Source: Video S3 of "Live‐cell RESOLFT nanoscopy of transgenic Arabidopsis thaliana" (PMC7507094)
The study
The authors try RESOLFT, a low-light super-resolution scanning method, on living green plant tissue. They use transgenic Arabidopsis thaliana expressing rsEGFP2, a reversibly switchable fluorescent protein, fused to MAP4, which labels microtubules. Leaf discs from plants about 21 days old are put in PBS under a coverslip and imaged without further treatment.

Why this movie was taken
It goes with the time-lapse imaging of cortical microtubules in leaf epidermis cells and with a computer analysis of filaments. Left: rsEGFP2-MAP4 signal, brighter colours mean more signal. Right: apparently the filaments detected by software in the same frame, coloured by estimated filament number (local brightness divided by the median, taken as one filament, then rounded). No colour key is given; blue is probably the lowest number, with green and warmer colours higher. No clock or scale bar is visible in the frames provided. A related series had about 12 s per frame and 30 nm pixels, but it is not stated that this movie is from it.

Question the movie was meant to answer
How are the microtubules arranged over time, and how many filaments does each detected line represent?

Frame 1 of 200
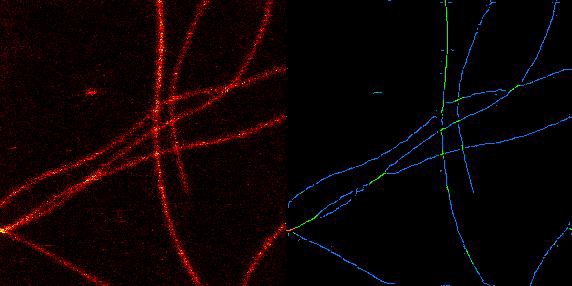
These are cortical microtubules, tubulin polymers held just beneath the plasma membrane of a leaf epidermis cell and labelled along their lattice by rsEGFP2-MAP4. From other work, they grow and shrink at their ends, are severed by katanin, and guide cellulose synthases, so their arrangement influences how the wall is reinforced. Microtubules that meet at shallow angles tend to zip into bundles; steep encounters more often end in crossover or collapse. The series asks how this network rearranges and whether each line is one microtubule or several.

At the start the array is sparse and not uniformly aligned: several oblique microtubules fan out from a convergence point and cross steeper ones. Most segments are assigned the lowest number, consistent with single microtubules, though that is an assumption of median scaling. Short higher values at crossings probably reflect overlap rather than bundling. The upper stretch of the longest steep filament stays higher well beyond any crossing, so it is probably two microtubules side by side, with one ending or departing near the main crossings. A thinner steep neighbour has a free end, a likely site of growth or shrinkage. The isolated spot could be a short microtubule fragment or a MAP4 aggregate. One frame cannot reveal dynamics.

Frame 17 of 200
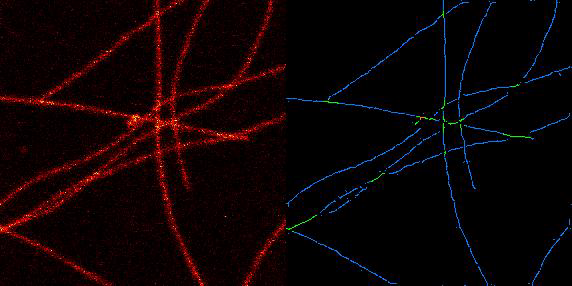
The cell is adding new microtubules to a largely stable array. One enters from the left edge and elongates at a roughly steady pace, crossing the oblique and steep microtubules without stalling. Its front part shifts sideways as it grows, so it is probably not yet firmly tethered to the membrane. It now overlaps an oblique neighbour at a shallow angle, raising the filament number there; this could be early zippering or simple overlap. A second enters from the top, grows obliquely at a similar speed, and has just reached the first one's shaft. Both advancing ends are probably plus ends.

The long steep filament loses a partner. Between frames 10 and 12 its extra signal disappears first near the crossings, then up toward the top edge, leaving mostly the lowest number. This supports two microtubules side by side, one depolymerising upward from its lower end. Its thinner neighbour's free end creeps back only slightly, so it looks nearly paused.

The first spot leaves toward the top edge by frame 7. Other bright spots enter from the left by about frame 11 and reach the central crossing by frame 17, moving faster than the growing ends. They are probably mobile MAP4-positive particles rather than anchored fragments, and inflate the count there.

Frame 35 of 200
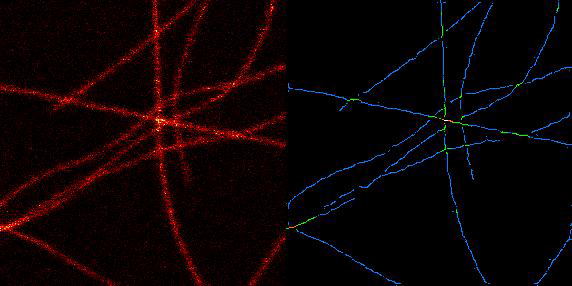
The oblique microtubule shows dynamic instability: it depolymerises, and a microtubule then grows back along nearly the same course. Its end had just met the transverse shaft at frame 17; by frame 18 its whole visible length is gone. If it shrank from that end, it did so at least ten times faster than it grew, though no intermediate shows the direction. The timing fits collision-induced catastrophe, which accounts for most catastrophes in Arabidopsis cotyledon and leaf epidermis (PMC4715342). There a pause often comes first, and none is visible here, so a spontaneous loss or a cut remains possible. From frame 25 an end advances again from the top, slightly displaced, crosses the long steep filament and passes the transverse one by frame 35. This is either rescue outside the field or a new microtubule, so similar encounters can end in collapse or crossover.

The transverse microtubule reaches the opposite edge by frame 20 and straightens. It diverges beyond its oblique neighbour, with higher counts confined to the overlap, so the zippering suggested earlier now looks unlikely.

The bright particle moves back and forth around the central crossing, inflating counts there. The thinner filament's end remains nearly paused.

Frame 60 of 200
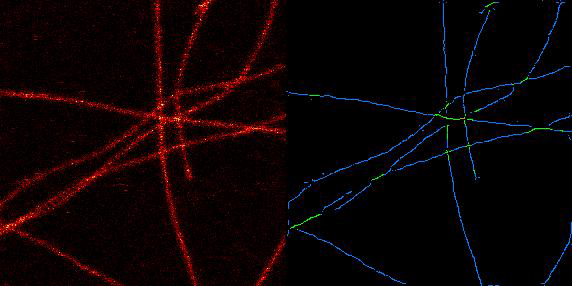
The oblique microtubule goes through a second round of dynamic instability: it keeps growing, then collapses completely. After passing the transverse microtubule, it reaches the left edge by frame 39 and spans the field through frame 50. At frame 51 its end has pulled back slightly from that edge; by frame 52 only the stretch between the top edge and the long steep microtubule is left, and by frame 53 that has gone too. This is shrinkage from the leading end back toward its origin, about ten times faster than its growth. The catastrophe began near or beyond the left edge, so neither visible crossover immediately triggered it. At frame 60 a bright spot with a raised count appears near the same entry point; it could be another growing end or a particle.

The lower oblique microtubule also shrinks, but is rescued in view. By frame 37 it has withdrawn from the left convergence point to near its junction with the middle oblique one; its end then regrows to the convergence point by about frame 41. Its plus end therefore probably points left.

The transverse microtubule survives but shifts sideways, and its overlap with the lower oblique one moves outward, so this remains a sliding crossover rather than a bundle. The thinner filament's end stays paused.

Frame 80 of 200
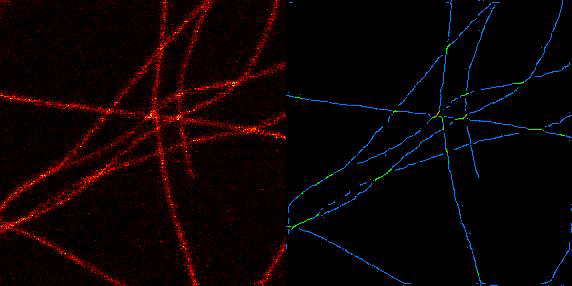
The bright entry spot left open at frame 60 was most likely a growing end: a third round of growth now starts there, and this time the microtubule zippers instead of simply crossing. Its end passes the steep microtubule around frame 63, reaches the transverse one by frame 67, and continues beyond both at a fairly steady pace, so neither steeper encounter visibly stops it. By frame 73 it meets the upper oblique microtubule at a shallow angle, bends, and follows it toward the left edge. The shared stretch then carries a raised filament number well beyond the meeting point and keeps it in places at frame 80, consistent with two microtubules side by side. In other plant cells, MAP65 crosslinkers stabilise such bundles; whether they act here is unknown, and MAP4 itself might contribute.

The steep microtubule bows sideways above the central crossing by frame 80, so it is probably loosely tethered there. The thinner filament's end remains paused.

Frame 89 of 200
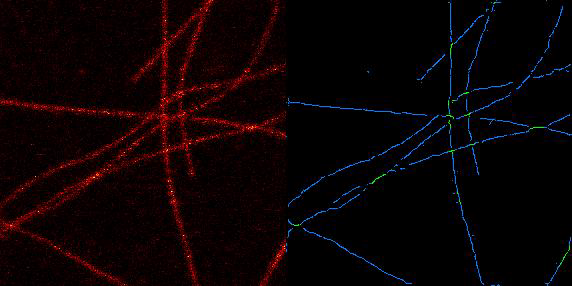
The oblique microtubule ends its third growth round in another catastrophe, and zippering did not save it. It still runs alongside the upper oblique neighbour at frame 88. By frame 89 everything beyond a free end just short of the transverse microtubule is gone, so it shrank at least about ten times faster than it grew. Plus-end depolymerisation back toward its origin explains this most simply. Severing seems less likely because the outer piece vanished too, though a cut followed by rapid loss can't be excluded.

The formerly shared stretch now drops to the lowest number while the neighbour stays on its course. This supports the earlier count of two microtubules side by side, and suggests that any crosslinking was too weak or too brief to stabilise the younger partner.

The steep microtubule's bow at frame 80 relaxes by frame 81, consistent with loose tethering near the central crossing. The thinner filament's end remains paused.

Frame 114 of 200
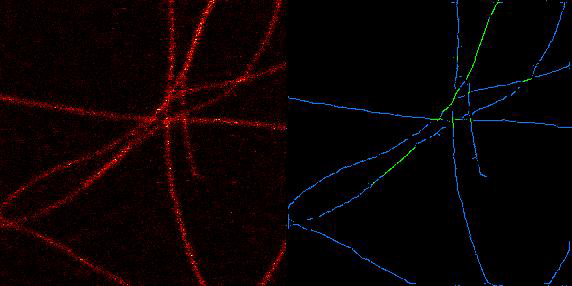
The array both loses and gains microtubules. The oblique microtubule finishes its third collapse by frame 90, and stays absent until an end re-enters from the same region around frame 105. This fourth round grows at about the earlier speed and reaches the transverse microtubule by frame 110, but along a steeper course. Its shaft then sweeps sideways, and by frame 114 it lies along the thin steep microtubule's upper stretch, where the number rises continuously. That suggests a weakly tethered young microtubule zippering onto its neighbour, before parting toward the central crossing. Its end reaches the middle oblique microtubule by about frame 112, so the raised count there by frame 114 probably means it has joined that one too.

The lower oblique microtubule cycles again. Its left part withdraws to the junction with the middle oblique one between frames 93 and 96, is rescued, and regrows to the left edge by about frame 103. Then it collapses fully: intact at frame 111, its left part is gone at frame 112, a short piece near the right edge remains at frame 113, and nothing at frame 114. This stepwise retreat toward the right points to plus-end depolymerisation rather than a cut. The thin microtubule's end remains paused.

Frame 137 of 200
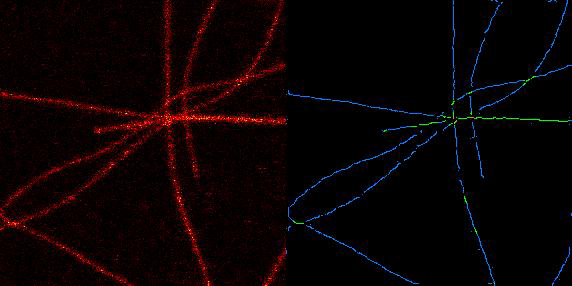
The oblique microtubule completes its fourth growth round and collapses again, while another microtubule grows in alongside the transverse one. The raised number on the middle oblique microtubule spreads outward at about the pace of a growing end, nearing the left convergence point by about frame 123, as expected of a zippered newcomer elongating along its neighbour. The stretch on the middle oblique microtubule drops to single brightness by frame 127 and that on the thin steep microtubule's upper part by frame 128. The loss therefore ran from the leading end back toward the origin, as in plus-end catastrophe, while both original partners persist.

The other newcomer enters from the right edge around frame 122, follows the transverse microtubule to the central crossing by about frame 133, then diverges, exposing a free end. If both advancing ends are plus ends, the pair is antiparallel, an arrangement that the crosslinker MAP65-1 favours in vitro (PMC3578873); its action here is unknown. The diverging branch also scores above one in places, so it may contain two microtubules, or its brightness may overestimate the number. The thin microtubule's end remains paused.

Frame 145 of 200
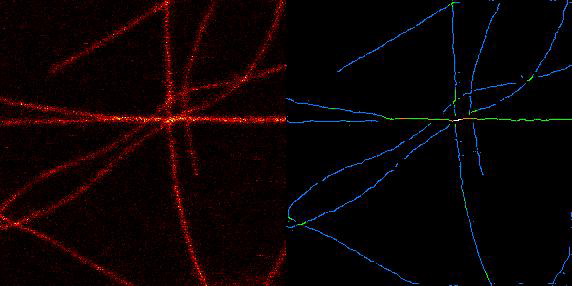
The newcomer beside the transverse microtubule keeps growing, and its shaft zips onto its neighbour behind the advancing end. The end reaches the left edge by about frame 143 at a steady pace. Meanwhile both shafts shift toward each other, and their fork moves outward, mostly between frames 141 and 142, then slows. The raised number spreads along the new shared stretch, while both arms beyond the fork score mostly one. This corrects my suggestion that the diverging branch might hold two microtubules. Sideways capture of a loosely tethered shaft, perhaps helped by crosslinkers or MAP4 itself, explains this better than the tip following its partner. The highest values remain at the crossing, where several microtubules overlap.

The oblique microtubule begins a fifth growth round: an end re-enters near the top of the steep microtubule by frame 138 and advances at a similar speed. Repeated regrowth from this region favours rescue or a persistent nucleation site outside the field. The thin microtubule's end remains paused.

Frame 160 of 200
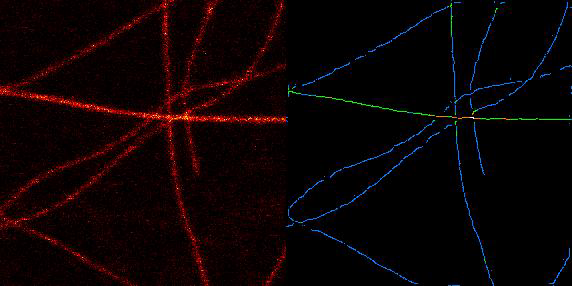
Two microtubules finish zipping together, joining side by side across the whole left half of the field. Their fork barely moves until about frame 152, then runs outward and leaves the left edge between frames 157 and 160. Most of the movement is the lower arm swinging up to its partner, while the upper arm shifts only slightly. The number on the newly shared stretch rises from mostly one to two, so the lower arm was captured, not lost by depolymerisation. The slow-then-fast course suggests that membrane tethers held the shaft until they released, after which adhesion, probably from crosslinkers or MAP4 itself, outweighed the cost of bending it. This strengthens the case for shaft zippering after growth.

The oblique microtubule's fifth round continues steadily. Its end reaches the left edge by frame 150, near the upper arm, and its shaft is still intact at frame 160. Whether it crosses or joins the pair is decided outside the field, and its arrival a few frames before the zipping speeds up may be coincidence. The thin microtubule's end remains paused.

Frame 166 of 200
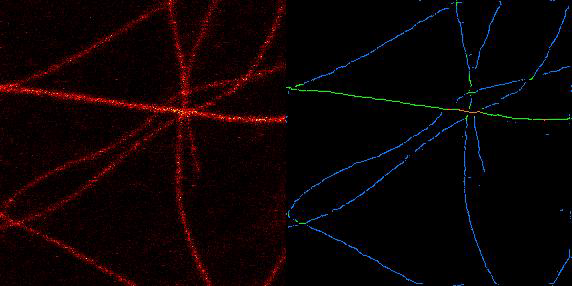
A short-lived newcomer shows how briefly a cortical microtubule can survive. It enters from the top beside the thin steep microtubule, and by frame 161 its free end is visible beyond their shared stretch. The end advances through frame 163, but the newcomer's distinct shaft has gone by frame 164. A raised number lingering near the entry point until then fits a shrinking remnant, so rapid catastrophe is likelier than a cut.

The long steep microtubule then bows abruptly toward its thin neighbour between frames 165 and 166. They now touch above the central crossing, with the number raised in places, and the transverse pair kinks there too. Most outer stretches barely move, so this is local displacement rather than drift. It probably reflects loose tethering and coupling at the crossing, perhaps with a push from a passing organelle. An earlier bow, away from the neighbour at frame 80, relaxed by the next frame, so contact alone does not yet show zippering.

The oblique microtubule's fifth round stays intact, and the thin one's lower end remains paused.

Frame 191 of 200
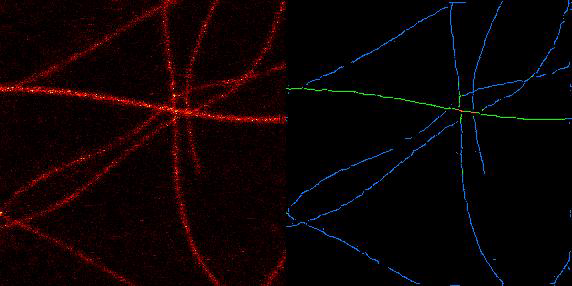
The array has entered a quiet spell: no microtubule visibly appears or disappears, although shafts keep moving sideways. The long steep microtubule leaves its thin neighbour by frame 170, and a clear gap remains, with both back mostly at the lowest number above the crossing. The contact at frame 166 was therefore transient displacement, not zippering. The steep shaft continues to shift unevenly along its length, consistent with sparse membrane tethers and pushing from the cytoplasm, possibly by passing organelles.

The transverse pair stays at about two along nearly its whole length even while it bends near the crossing. Together with its persistence since about frame 160, this supports a stable bundle rather than chance overlap, though not a particular crosslinker.

The oblique microtubule's fifth round is now its longest-lived, still spanning to the pair at the left edge. Contact there might stabilise it, but its third round collapsed despite zippering, so chance remains possible. The thin microtubule's lower end remains paused.

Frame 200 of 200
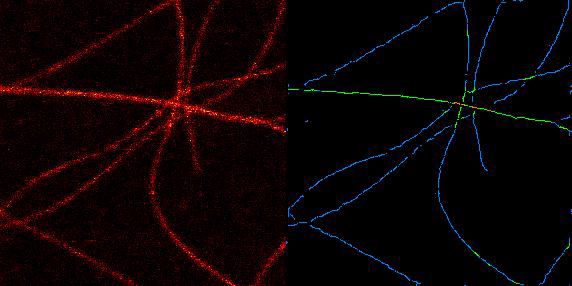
The long steep microtubule buckles into an S around the central crossing, ending the quiet spell without any visible loss of polymer. Below the crossing it bows strongly away from its thin neighbour, mostly between frames 193 and 197, then holds that shape; above, it leans toward the neighbour. The oblique microtubules barely move, so this is not drift. Microtubules hardly stretch, so the longer curved path means shaft slid in from outside the field. Axial compression or a sideways push from an organelle or cytoplasmic streaming could do this, with the crossing acting as a partial pivot. The number stays mostly one below the crossing, and the shaft stays continuous, so bending has not visibly broken it.

The transverse pair frays near the right edge by frames 199–200, where detection splits in two. The bundle may be opening locally there, although a newcomer is possible; elsewhere it stays at two.

The oblique microtubule's fifth round survives to the end, and the thin one's lower end remains paused.

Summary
In this epidermal cell, cortical microtubules combine long-lived polymers with neighbours that repeatedly grow and collapse, so the array is remodelled piece by piece. The transverse microtubule grows in by frame 17 and spans the field by frame 20. An oblique microtubule cycles through dynamic instability: it is lost by frame 18, then regrows and collapses by frames 53, 90 and 128. Its fifth round, from about frame 138, survives to the end. The lower oblique microtubule also cycles, twice shrinking and regrowing in view (frames 36–41 and 93–103) before it is lost between frames 111 and 114. Encounters vary: some microtubules cross, while others zipper at shallow angles (frames 73–88). From about frame 122 a newcomer follows the transverse microtubule and diverges at the crossing. Its shaft is then captured sideways, completing a lasting pair by frame 160. Shafts also shift and bow, and the long steep one buckles strongly around frames 193–197, suggesting sparse membrane tethering. In other work, such arrays guide cellulose synthases; the wall is not visible here.

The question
The movie answers partly. The arrangement is clear: a sparse, mixed-orientation network keeps its main upper and middle oblique and steep members, loses the lower oblique one and gains a transverse pair (compare frames 1, 60, 160 and 200). Most lines score one and are probably single microtubules; some stretches score two, notably the transverse pair in frame 160. Partner gain and loss support this: the score rises as shafts join (frames 141–160) and falls when a partner disappears (frames 10–12, 88–89 and 126–128). This supports relative counts, but the median assumption is not independently calibrated. Crossings, MAP4-positive particles and uneven labelling can inflate values without bundling. Without a stated frame interval, rates are only relative: the oblique microtubule shrinks about ten times faster than it grows, against about 2.5-fold between mean plus-end rates in Arabidopsis cotyledons (PMC5443160).

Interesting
1. The oblique microtubule regrows repeatedly from one region (frames 25, 60, 105 and 138). This could be rescue of a surviving stub or a persistent nucleation site; the lower oblique one shows that rescue does occur in this cell. Recurrence is clear, cause unknown. A wider field with EB1 and γ-tubulin-complex markers could distinguish them.

2. The fork between two transverse shafts pauses, then zips outward (frames 145–160). This could reflect crosslinker adhesion overcoming membrane tethers. I am confident of the zippering, less so of its cause, and MAP4 overexpression could contribute. Labelled MAP65, *map65* mutants and a non-MAP4 tubulin marker would test this; EB1 would show whether the pair is antiparallel.

3. The thin steep microtubule's free end persists throughout, creeping back over 200 frames by only about the distance a growing end covers in one, with roughly half of that early on (frames 1–26), while nearby ends cycle. It could be a minus end, which in plants mostly pauses or slowly depolymerises and is stabilised by SPIRAL2 (PMC10980340), or a paused plus end. Persistence is clear, polarity unknown. EB1 and SPIRAL2 markers could identify it; *spr2* mutants could test stabilisation.

